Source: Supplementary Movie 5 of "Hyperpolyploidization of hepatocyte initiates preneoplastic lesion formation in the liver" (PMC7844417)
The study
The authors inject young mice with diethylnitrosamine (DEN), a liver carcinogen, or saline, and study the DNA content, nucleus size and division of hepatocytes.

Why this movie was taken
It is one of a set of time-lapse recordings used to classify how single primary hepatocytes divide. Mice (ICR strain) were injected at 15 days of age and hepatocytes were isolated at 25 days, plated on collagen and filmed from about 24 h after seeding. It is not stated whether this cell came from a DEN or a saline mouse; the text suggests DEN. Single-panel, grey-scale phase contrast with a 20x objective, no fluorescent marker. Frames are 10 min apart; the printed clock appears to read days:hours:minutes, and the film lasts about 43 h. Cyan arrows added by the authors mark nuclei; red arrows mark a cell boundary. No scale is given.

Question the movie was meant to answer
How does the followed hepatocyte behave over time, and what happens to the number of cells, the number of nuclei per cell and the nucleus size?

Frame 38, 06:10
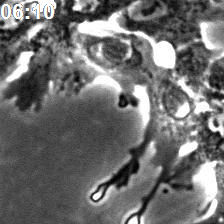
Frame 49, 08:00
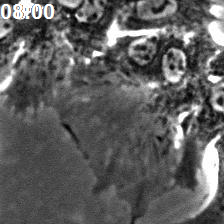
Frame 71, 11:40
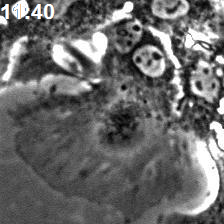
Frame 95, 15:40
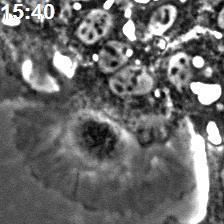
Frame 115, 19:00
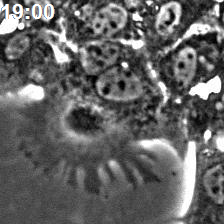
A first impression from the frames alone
One lineage apparently fails a late step of cytokinesis after pooling two nuclei, then succeeds a cycle later. Seen: two bodies, each with one nucleus, separate by 05:50. The pale band between them narrows by 07:20 and is gone by 08:00, and the nuclei then pair. Both nuclei vanish together at 20:10 and only two products form. After that second cleavage the boundary stays traceable to the end. Inference: the first furrow ingressed and then regressed, giving a binucleate cell of higher ploidy, and the same cytoplasm later completed cytokinesis. Failure would then not be a fixed property of the cell. A visible difference is that after the first division the halves respread as one broad lamella across the old cleft, while after the second an open notch first kept them apart. Respreading geometry might therefore influence regression. Against this: two tightly apposed sisters could have lost their visible seam.

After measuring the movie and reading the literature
Liver cell fails division once, then succeeds
One two-nucleus liver cell pinches in two but apparently rejoins, and about 15 hours later divides into two single-nucleus cells, which is exactly what the authors made the movie to show; the added idea that the way the halves respread decides the outcome is not supported by the paper's other movies.

Hepatocytes often become polyploid by starting to divide and not finishing. This movie follows one such cell, so every claim here rests on one lineage and two mitoses.

The tests that would prove regression (membrane or midbody marker, dye exchange, DNA content) cannot be run on phase contrast. The substitute I built, a brightness barrier between nuclei, failed its cross-movie check: daughters in Movie 1, labelled complete, fall to 1.08 times background, while Movie 3's binucleate cell gives 0.87-1.61. Seam contrast alone therefore decides nothing.

What is seen is still coherent. The cell begins with two nuclei, which are gone by frame 32. By frames 35-36 two bodies, each with one re-forming nucleus, lie beside a bright cleft. Within this movie the barrier falls from 126-204 (frames 36-44) to 38 (frame 49), and the nuclei move from about 81 to about 30 px apart and later abut. At the next mitosis both nuclei are present at frame 121 and absent at 122, and two bodies with one nucleus each emerge. Separate sisters should have given four. Saturation hides the chromosome plates, so pooling is inferred. After this division a line is seen between the nuclei in the sampled frames to 255 and they do not pair, but the barrier ratio drops to 1.04-1.06 in three frames, so completeness is likely rather than shown. Nuclear area is about 1.5 times larger than at the same age after the first division, from one usable contour each; no enlargement was measurable across the first cycle.

The proposed influence of respreading does not hold up. A notch also opens after the first cleavage and a lamella also closes the mouth after the second; the difference is about 1 h versus 1.7 h. In 2 of 2 scoreable movies the link runs the other way: Movie 1 spreads at its cleft within about 30 min and completes, and Movie 3 keeps wide notches and fails.

The main finding is the stated purpose of the movie: legend and Results say abscission failure followed by complete cytokinesis, Methods define it, Figs 1i and 5e count it and Fig. 8 draws it. Similar regression is known in Per-null mouse hepatocytes and human organoids, division of binucleate hepatocytes into two mononucleate cells is reviewed, and mechanics of abscission is reviewed. The observation is real, ordinary and already reported.

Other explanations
1) Two apposed, separate sisters whose seam lost contrast: about 6%. For: Movie 1 seam falls to 1.08 of background at frame 43. Against: both nuclei vanish in the same interval and only two products appear.
2) Full separation then re-fusion: about 3%. Not distinguishable from regression without a midbody marker; the seam lasts under about 2.5 h, within the 1-4 h bridge time reported for failing hepatocytes (PMC5740157).
3) Second division incomplete (persistent bridge, or failure after the film): about 20%. For: barrier/background 1.04-1.06 at frames 156, 165, 215; a referee doubted completeness in the earlier version, and the authors replaced the movie. Against: a line between nuclei to frame 255 and no pairing in about 20 h.
4) Respreading or notch geometry decides regression: about 4%. For: one lineage, notch open longer before success. Against, 2 of 2 scoreable movies: Movie 1 spreads lamellae at the cleft mouth by frames 19-22 and completes; Movie 3 keeps wide bright notches at frames 24-28 and becomes binucleate. Respreading may also be a result of regression.
5) Aurora B hyperactivation after DEN (authors' mechanism): population evidence in Fig. 5 and Supplementary Fig. 5; untested in this cell, whose treatment is unstated.

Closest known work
Nearest: PMC7844417 (opened, source): same event, movie and interpretation; nothing left as new except the geometry idea. PMC5740157 (opened at passages): same kind of time-lapse; Per-null hepatocytes furrow, stay bridged 1-4 h and fuse back (17.5% of 717 versus 5.30% of 526 wild type); differs in genotype, and no failure-then-success lineage in the passages read. PMC11090133 (opened at passages): human hepatocyte organoids, furrow regression over 0.5-2.5 h, lost membrane anchoring at the midbody; binucleated cells re-enter M phase giving 2, 3 or 4 nuclei. PMC3485502 (review, opened at passages): binucleate 2x2n hepatocytes can give two mononucleated 4n cells; its first step has no contractile ring. PMC9730121 (review, opened at passages): traction and respreading affect abscission; profilin-1 loss lowers traction and gives binucleation, in chondrocytes. PMC5823655 (abstract only): tension-driven abscission in fibroblasts.

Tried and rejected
Barrier measure: first version had a rounding bug giving false 254 values, fixed, then tested with jitter on Movies 1 and 3, where it failed to separate labelled complete from labelled binucleate pairs; it is kept only as a description of fading within the main movie. Straight-line peak brightness was contaminated by droplets. Several nuclear contours failed and were discarded. Repeated or spliced frames: none. Geometry as a rule: rejected on Movies 1 and 3. Movie 4 too crowded to score. Counting mitotic plates: not possible, frames 123-128 saturated.

